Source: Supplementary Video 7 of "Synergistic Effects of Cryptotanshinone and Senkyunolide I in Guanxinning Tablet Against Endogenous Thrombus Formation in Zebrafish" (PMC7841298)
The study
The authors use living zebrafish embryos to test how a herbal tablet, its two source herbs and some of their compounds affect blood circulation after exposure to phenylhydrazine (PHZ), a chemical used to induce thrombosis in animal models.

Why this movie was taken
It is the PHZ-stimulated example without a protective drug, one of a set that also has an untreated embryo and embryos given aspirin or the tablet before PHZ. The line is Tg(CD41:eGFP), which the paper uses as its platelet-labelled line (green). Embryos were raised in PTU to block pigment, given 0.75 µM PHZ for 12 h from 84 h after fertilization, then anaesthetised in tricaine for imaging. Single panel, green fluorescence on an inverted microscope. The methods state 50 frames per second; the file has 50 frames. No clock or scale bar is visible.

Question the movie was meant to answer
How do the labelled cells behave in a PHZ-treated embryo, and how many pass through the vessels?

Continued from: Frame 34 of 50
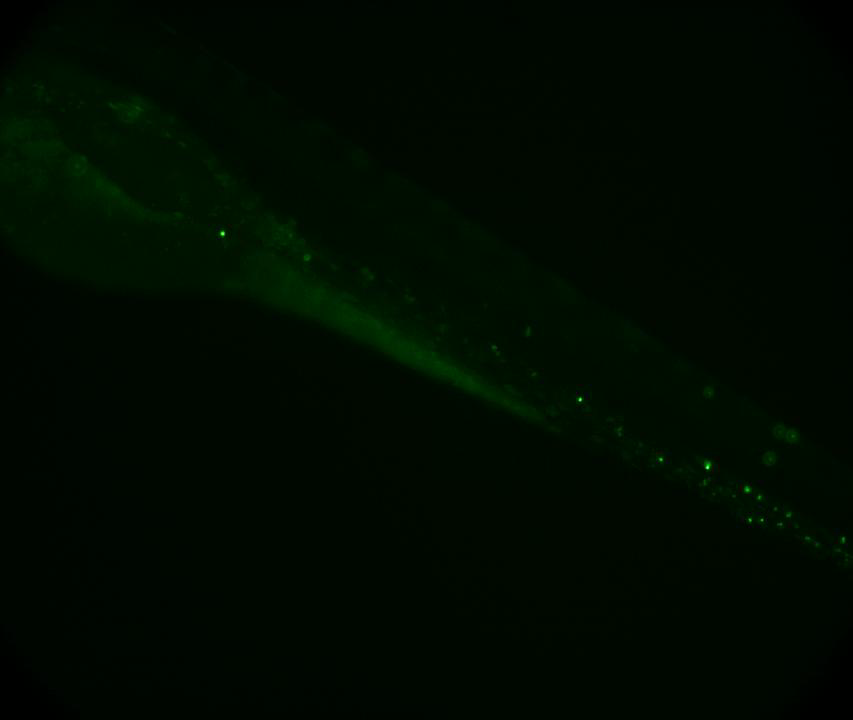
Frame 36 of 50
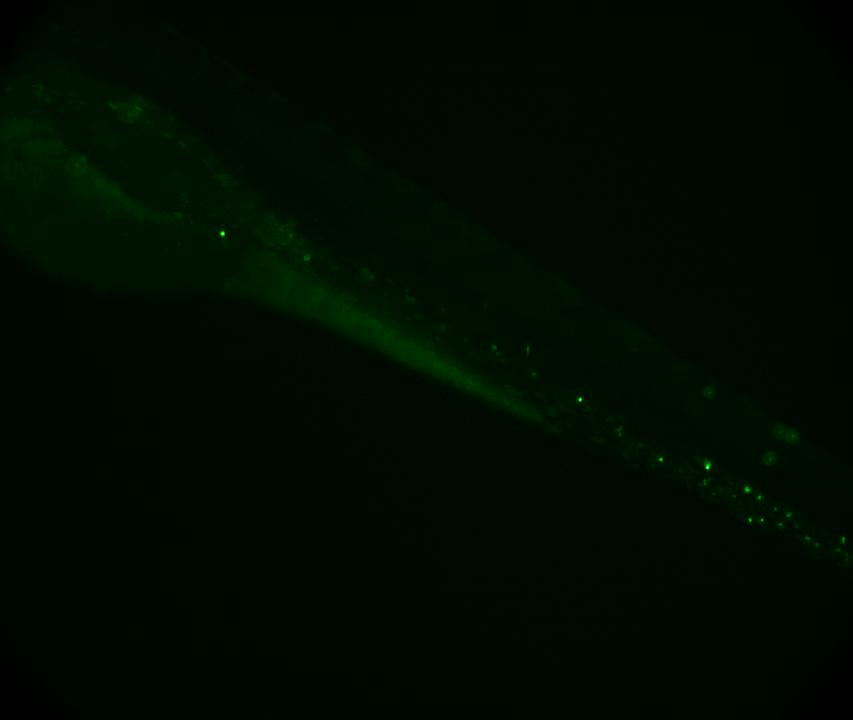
The CD41-positive traveller is still draining ventrally through what is probably the lower half of an intersegmental vein. It takes two steps of similar length, both ventral and somewhat tailward. This is the same slant the artery showed below its bend, so the cell is likely past the chevron bend and following the somite boundary.

The cell stays drawn out along its path and narrows to a thin, sharper streak. Better focus probably explains the narrowing, as the vessel curves back toward the midline plane, though a narrow lumen squeezing the cell could add to it.

The even steps contrast with the surge and near-stall in the aorta. That fits a pulse damped by small-vessel resistance and elastic walls, but two steps could also lie within one phase of the beat.

The cell has come down almost to the level of its own earlier aortic course. It is still dorsal and tailward of the stationary pair, with clear space between them, so it has not joined them. The fixed cells and caudal haematopoietic crowd do not move, and no second traveller is clear.

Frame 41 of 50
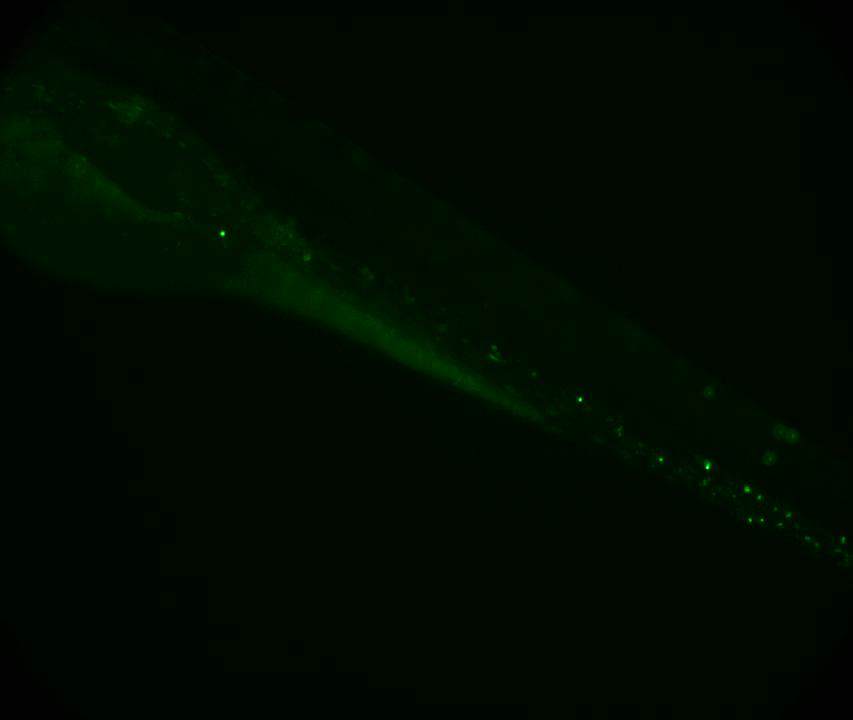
The CD41-positive traveller has probably drained into the posterior cardinal vein and is now heading back toward the heart, as predicted. It makes one long ventral step, still slanting slightly tailward, crosses the level of its earlier aortic course, swings round beside the faint stationary cell, then travels headward along the body axis. It now runs parallel and ventral to its first, tailward run. That reversal, just after a descent from the back, fits a vein lying below the aorta. The circuit from aorta through the muscle branches to the main return vein therefore seems open despite PHZ, at least along this route.

The long last step in the branch could be a remaining pulse. Once the cell is in the vein, its headward steps are shorter and fairly even, without the surge and near-stall seen in the aorta. Other work modelling the zebrafish trunk also gives the caudal artery stronger pulses than the caudal vein (PMC10721208). The vein is probably also wider, which would slow the flow.

The cell is now against the ventral side of the stationary pair. Whether it touches them or passes at another depth is unclear; departure next would rule out lasting attachment. The other held cells stay put, and this remains the only clear traveller.

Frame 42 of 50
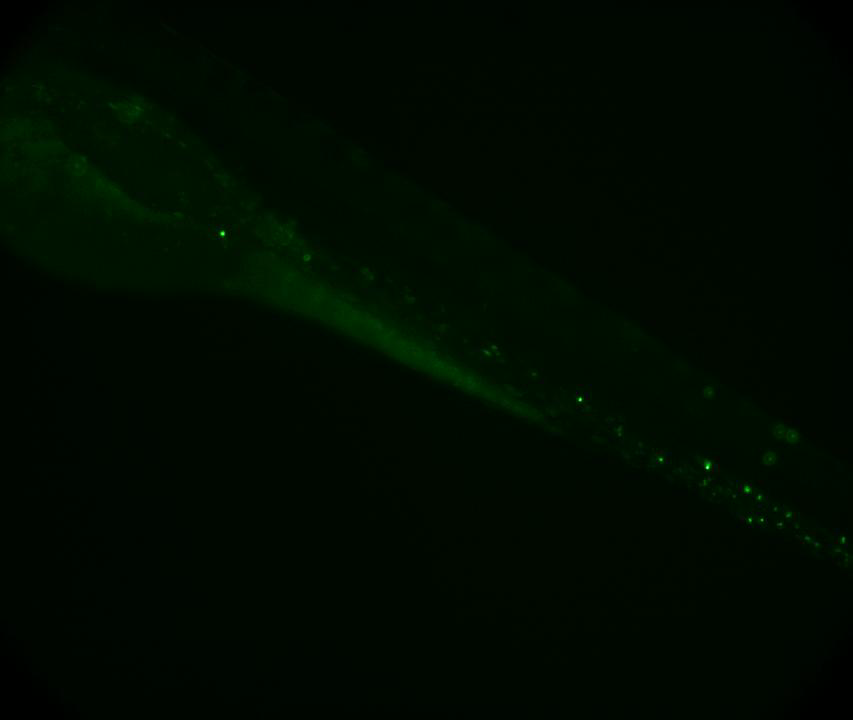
The CD41-positive traveller begins to clear the stationary pair and carries on toward the heart, so the contact suspected in the last note was not lasting attachment. It slides headward along the body axis by about two-thirds of its own streak length and now lies just on the headward side of the pair, with a narrow dark gap between them. The two held cells keep their positions, so the passing cell neither dislodged nor joined them.

Activated thrombocytes would be expected to bridge to one another through fibrinogen held by αIIb integrin. A clean pass suggests that this cell was not activated enough to stick, or that it travelled at a different depth and never touched the pair; this view cannot tell which.

The cell remains slightly drawn out along its path, and the step is only a little shorter than the earlier venous ones, consistent with steady, slow return flow in what is probably the posterior cardinal vein. No second traveller is clear.

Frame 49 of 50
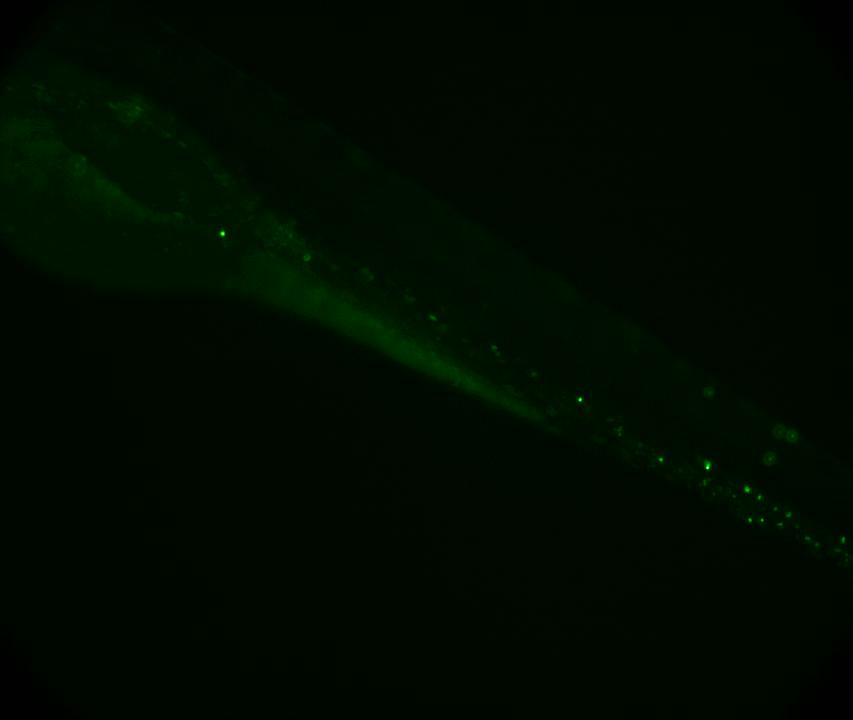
The CD41-positive traveller continues toward the heart in what is probably the posterior cardinal vein, so return flow persists along this stretch above the yolk extension. It advances in every frame, with steps differing by about half at most and no near-stall. That supports a pulse damped by the small vessels, though a weak beat may remain.

It passes a second faint stationary cell and clears it without pausing, so two close passes have now ended without aggregation. Either the traveller is not activated enough to stick, or those cells lie outside its vessel.

The traveller is now headward of where it was first seen beside the pair, having returned through trunk branches without reaching the caudal crowd. The loop therefore shows open vessels in the trunk but says nothing about possible blockage in the tail. One clear traveller hints at sparse passage, but linking that to PHZ needs the untreated embryo, since the other labelled cells may be normal residents.

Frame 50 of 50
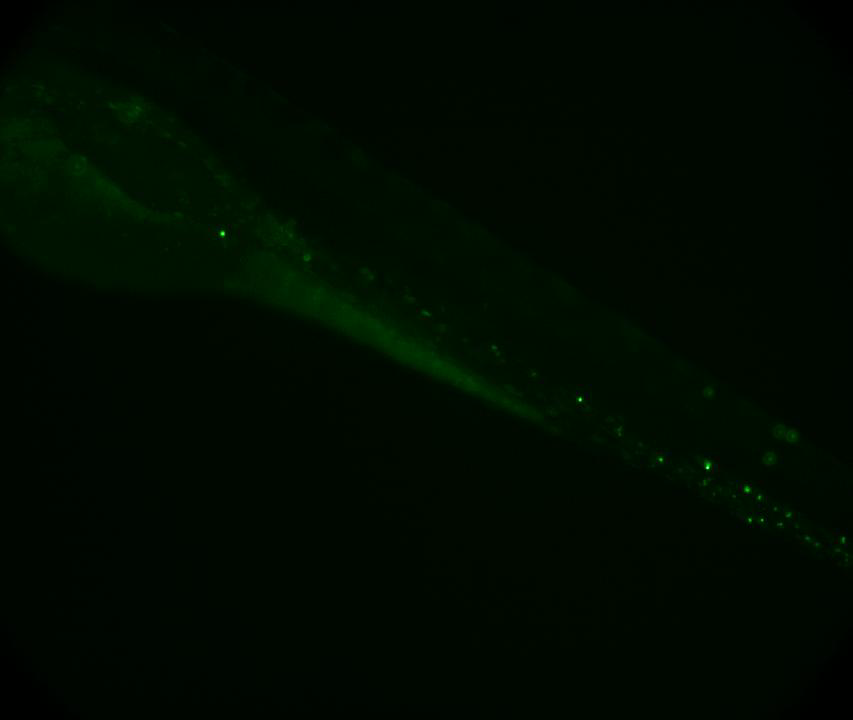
The posterior cardinal vein, if that is what this is, is still draining toward the heart as the movie ends. The CD41-positive traveller takes one more headward step, about two-thirds of its own streak length and slightly below its average since it cleared the pair, and stays drawn out along the body axis. Nothing here points to arrest or a new obstruction.

The bright round cell, the pair and the caudal haematopoietic crowd hold their places to the end. Over a recording of probably only a few seconds, that fits both adherent thrombocytes and resident progenitors, so it does not show thrombosis. The untreated embryo has a similar fixed caudal crowd, which favours residents there.

For the passage question, this fish shows one clear traveller, which passed the pair twice, tailward in the aorta and headward in the vein; counting crossings would count it double. The untreated embryo usually has about nine labelled cells moving in view at once. This fish's circulating pool is therefore visibly sparse, as expected if PHZ removes thrombocytes from the flow, but one fish per condition cannot prove the cause.

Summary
In zebrafish, the heart drives CD41-labelled thrombocytes tailward through the dorsal aorta; trunk branches and veins return them. PHZ damages red cells and probably endothelium, which could favour sticking. Here one clear traveller kept circulating. In frames 1–15 it moved tailward in what is probably the aorta, in surges and near-stalls six frames apart, probably paced by the heartbeat. From frame 16 it climbed a likely intersegmental artery, nearing the back by frame 22. It ran headward along the probable dorsal anastomotic vessel, then descended through a likely intersegmental vein (frames 28–37), with its speed still rising and falling at about the same spacing. From frame 38 it headed toward the heart in the probable posterior cardinal vein, with more even steps, until frame 50. Other labelled cells, including the caudal haematopoietic crowd, stayed put. At the stated 50 frames per second the movie lasts one second, but the surge spacing would then imply an improbably fast heart, so real times are uncertain.

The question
The movie answers this partly. It shows one clear travelling cell completing a trunk loop (frames 1–50), pausing without lasting arrest (3–7, 10–15), and passing two held sites without joining them (41–49). Many labelled cells remain stationary throughout; compare frames 1 and 50. The visible count is therefore one, and crossing counts would register this cell twice near the stationary pair. The untreated embryo (Video 6), at similar magnification, usually has about nine labelled cells moving at once, including some in the tail vessels, where none is seen moving here. Its two best-tracked aortic cells move about five times farther per frame. Passage is thus sparser and arterial transport slower in this fish, in the direction expected of PHZ, but one fish per condition and different image brightness do not prove the cause. Thrombosis is not established: held cells may be normal residents, and the untreated fish also has a fixed caudal crowd.

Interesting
First, the traveller returns through trunk branches without reaching the tail. Labelled cells in the untreated embryo also enter trunk branches, so this short circuit can be ordinary flow; diversion around raised caudal resistance is possible but not needed. I am fairly confident of the path, but not of diversion. A vessel reporter plus labelled red cells would map routes with and without PHZ.

Second, aortic near-stalls give way to more even venous steps. Damping itself looks normal: untreated aortic cells surge at about the same spacing and venous cells move more evenly, and models of the zebrafish trunk give stronger arterial than venous pulses (PMC10721208). What differs is that two untreated cells tracked along the aorta never nearly stop between surges. With a similar rhythm, that points to weaker forward flow or a slow path near the wall rather than a slower heart, if the frame rates match. Both fish should have received tricaine, so it alone is a weaker explanation. I am moderately confident of the difference, not of its cause. Timestamped imaging of heart and aorta in many fish, with and without PHZ, would test it.

Third, labelled cells are held outside the caudal crowd. The pair, the faint cell and the bright round cell lie between the traveller's aortic and venous courses, so they may be progenitors in tissue rather than clots in either stream. Blurred spots near the back resemble the traveller when it was out of focus there, so they could be thrombocytes parked in small dorsal vessels, or autofluorescence. Their immobility is clear; their identity is not. Optical sectioning with vessel and fibrin labels, spectral controls and hours-long tracking would test this.

